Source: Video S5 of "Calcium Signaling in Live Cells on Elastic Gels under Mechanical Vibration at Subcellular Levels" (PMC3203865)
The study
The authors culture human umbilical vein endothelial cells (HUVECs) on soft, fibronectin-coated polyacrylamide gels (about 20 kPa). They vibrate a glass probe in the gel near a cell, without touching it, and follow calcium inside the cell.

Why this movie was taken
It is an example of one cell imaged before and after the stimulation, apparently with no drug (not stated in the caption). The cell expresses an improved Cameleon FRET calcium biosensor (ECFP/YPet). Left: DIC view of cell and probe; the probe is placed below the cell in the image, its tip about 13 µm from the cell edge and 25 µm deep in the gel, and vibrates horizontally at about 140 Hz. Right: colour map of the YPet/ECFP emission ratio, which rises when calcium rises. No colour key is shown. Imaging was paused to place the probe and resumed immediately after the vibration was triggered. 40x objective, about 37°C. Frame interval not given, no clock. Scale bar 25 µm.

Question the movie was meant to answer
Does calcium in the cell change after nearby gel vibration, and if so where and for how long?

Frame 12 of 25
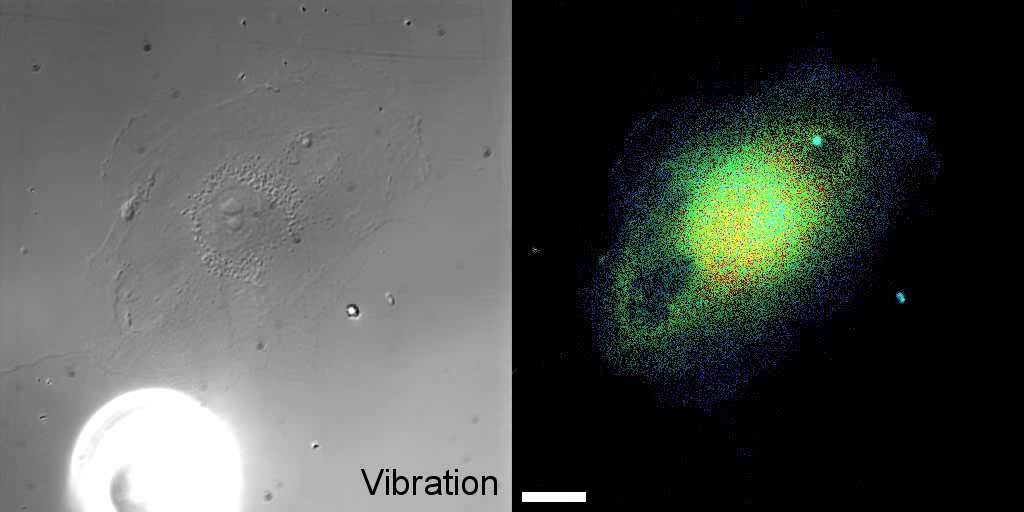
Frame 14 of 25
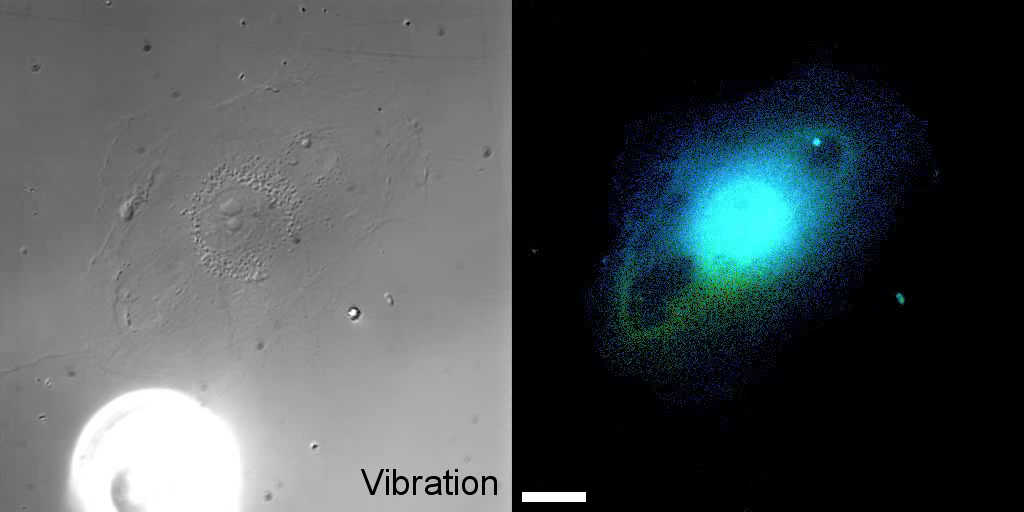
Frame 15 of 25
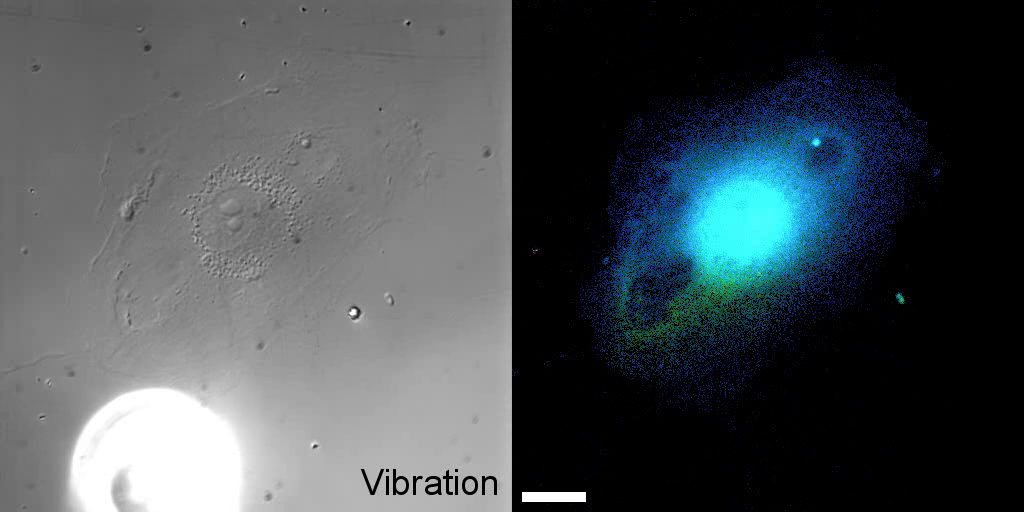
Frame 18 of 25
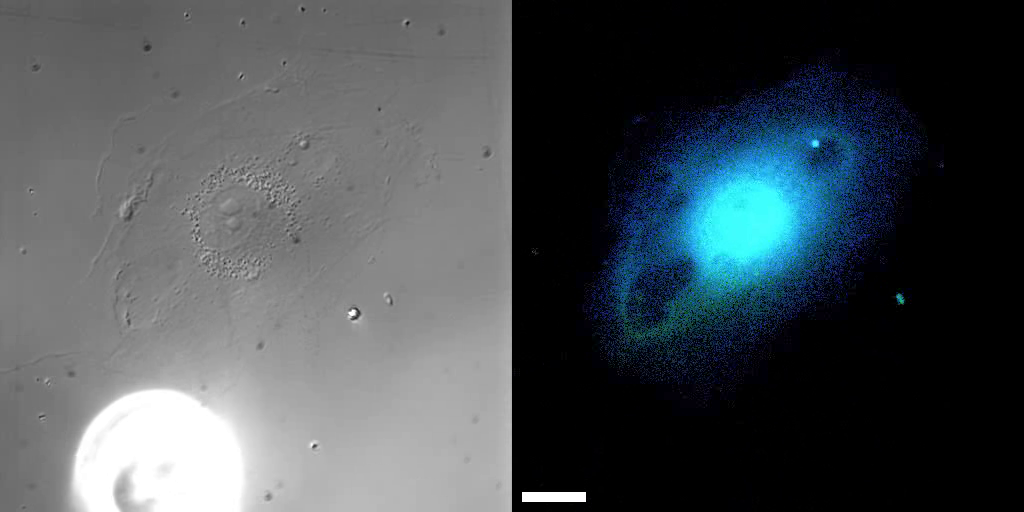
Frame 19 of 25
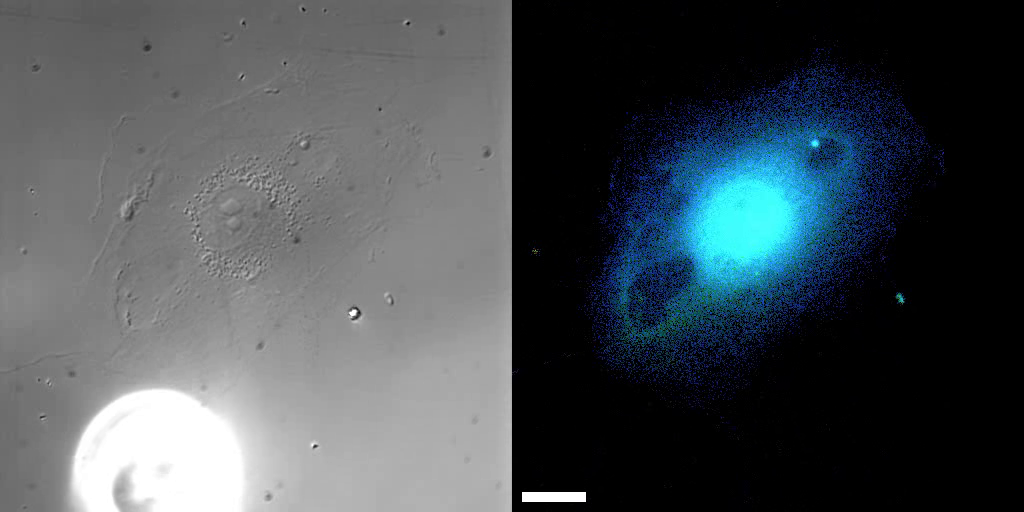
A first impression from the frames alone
Recovery sweeps across the cell from the far side toward the probe, leaving a persistent raised band. Seen: by frame 12 the nuclear region is already lower on the side away from the probe. By frames 14 to 15 the far side is at baseline, while a band facing the probe stays raised and fades slowly through frame 19. Inference: residual static gel strain under the inserted probe may sustain channel entry after the brief shaking has died, so the probe's indentation, not only its vibration, could shape the response. Slower clearance in this cytoplasm is an alternative, since the same end was active before vibration.

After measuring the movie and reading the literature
Calcium clears slowest on the vibrated side
In one endothelial cell, calcium raised everywhere by a brief nearby shake fell quickly in most of the cell but lingered in a strip facing the probe, with no sign that the parked probe was what kept it up.

What cannot be shown comes first. This is one cell and one vibration. The only other calcium movie, S6, barely repeats the pattern, and no file contains an opposite-side probe, a probe without vibration, or a drug during the tail.

In this cell, calcium rose everywhere after the shake. Most cytoplasm was back near baseline by frames 14-15, but cytoplasm facing the probe lagged. In regions defined only by distance, near and far rose alike (60 and 64 degrees of hue), yet by frame 15 the near region kept 41% of its rise and the far region 3%. The difference survives in raw pixels of equal brightness and when the band is rotated around the nucleus. The nucleus also recovered last on its probe half. The word 'sweep' is too strong: the far three-fifths recovered together, and some far cytoplasm was still rising at frame 12.

The first reader suggested static strain under the parked probe. Calcium fell while the gel image was steady, and probe withdrawal caused no drop but a small, brief rise. In S6 calcium neared baseline with the probe still in place. The authors report, without data, that manual stretch of the same magnitude evoked nothing. Channels that adapt under constant strain remain possible, so this idea is disfavoured, not eliminated.

Slow clearance at that end is the serious rival, since the end was active at frame 5. That single event fell from 26 to 7 within a frame, whereas the same pixels after vibration took about three to four frames to fall from 34 to 15. But a small event can simply spread away, and the event covers 13% of the band.

I think it slightly more likely than not, about 50% against a spread of rivals, that the most strained cytoplasm kept a fading calcium source. Whether by entry, store-linked release or a resealing leak is untested. S6 counts against generality: its near side lags by about one frame, and clears nearly as fast as its own spontaneous event.

The paper plots this tail in Fig 2A, same cell, and does not discuss it; Figs 3-5 score only global, local or no response. The successor paper reports near-probe rises, and I found no recovery comparison in the passages read. What remains is a modest spatial detail. Moving the probe to the opposite side of the same cell and removing external calcium during the tail would decide.

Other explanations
1. Static gel strain under the parked probe sustains entry (first reader's idea): about 10%.
Against: band calcium falls 102 to 14 while DIC texture barely moves (frames 11-19: near 0.3 px, far 0.6 px). Removing the probe at frame 20 gives no drop but a small rise (band 14 to 18; a 1,900-px patch 12.5 to 28). In S6 calcium nears baseline by frame 34 while the probe stays to frame 39. Manual stretch of the same magnitude gave no response, per the authors, data not shown.
For or open: the hold does carry some static displacement, roughly 1-3 px or 0.4-1 um, against 99th-percentile peaks near 12 um during vibration. Adapting channels would decay under constant strain and are not excluded.

2. Intrinsically slow or excitable cytoplasm at that end: about 25%.
For: spontaneous rise there in frames 4-6; correlation 0.66-0.74. Against: that rise cleared faster, and its ROI covers 13% of the band.

3. Membrane wounding and resealing, one form of the best reading: about 15% on its own.
For: band brightness remains 0.77 of baseline at frame 25, mirror 0.91; strain is in a range used in injury studies. Against: brightness also falls reversibly with calcium (event ROI 0.63 at frame 5, back to 1.0); published closure is about 5-7 s.

4. Display, drift or low-signal artefact: about 5%. Brightness-matched raw pixels keep the difference; dim pixels are bluer at baseline, the opposite sign; debris moves about 1 px. Hue is uncalibrated, so sizes in ratio units are unknown.

Items 2 and 3 can coexist with the best reading, so the figures are not a partition.

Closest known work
Nearest, opened: PMC3203865 (source; Fig 2A plots the slower Closer tail of this cell without comment). What is left as new is only its map (a band, not a sweep; the nucleus last on the probe half), the comparison with this cell's own spontaneous event, and the absence of a fall on probe release.

- PMC4422584 (opened): successor setup, HUVECs, vertical 207 Hz probe. Same: transient rise mostly near the probe, weaker farther off. Differs: measured near the probe by peak; the passages I read give no near/far recovery comparison.
- PMC4168753 (opened): AFM on osteoblasts. Local calcium with gentle deformation lasts in proportion to contact time; injury gives global transients independent of it. Differs: direct contact, other cell type.
- PMC7895973 (opened): laser wounds in MCF7; calcium accumulates near damage, then clears; closure about 5-7 s. Differs: different insult.
- PMC4337650 (keyword read returned only references; abstract): force-evoked signals at membrane and ER in MSCs. Recovery not read.
- PMC2675060 (search opening only): stretch and cytoskeletal fluidization; not tested.

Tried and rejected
- First crop of the ratio panel started at x=546; the panel starts at x=512. A check was only a first look; later measurements use 512.
- Moving recovery front: rejected.
- Peak height or brightness as the cause: rejected by mirror, rotation, geometric and brightness-matched controls.
- Band ROI alone: set aside as circular at frames 15-16; replaced by geometric ROI.
- Far-region decay constant for frames 14-19 (4.9 frames): not used, because the signal is already at baseline (0.4-2.5) and the fit is meaningless.
- Vertical thirds as in the paper: near third had only 1,418 usable pixels.
- Brightness loss as proof of sensor leak: confounded with calcium-dependent dimming.

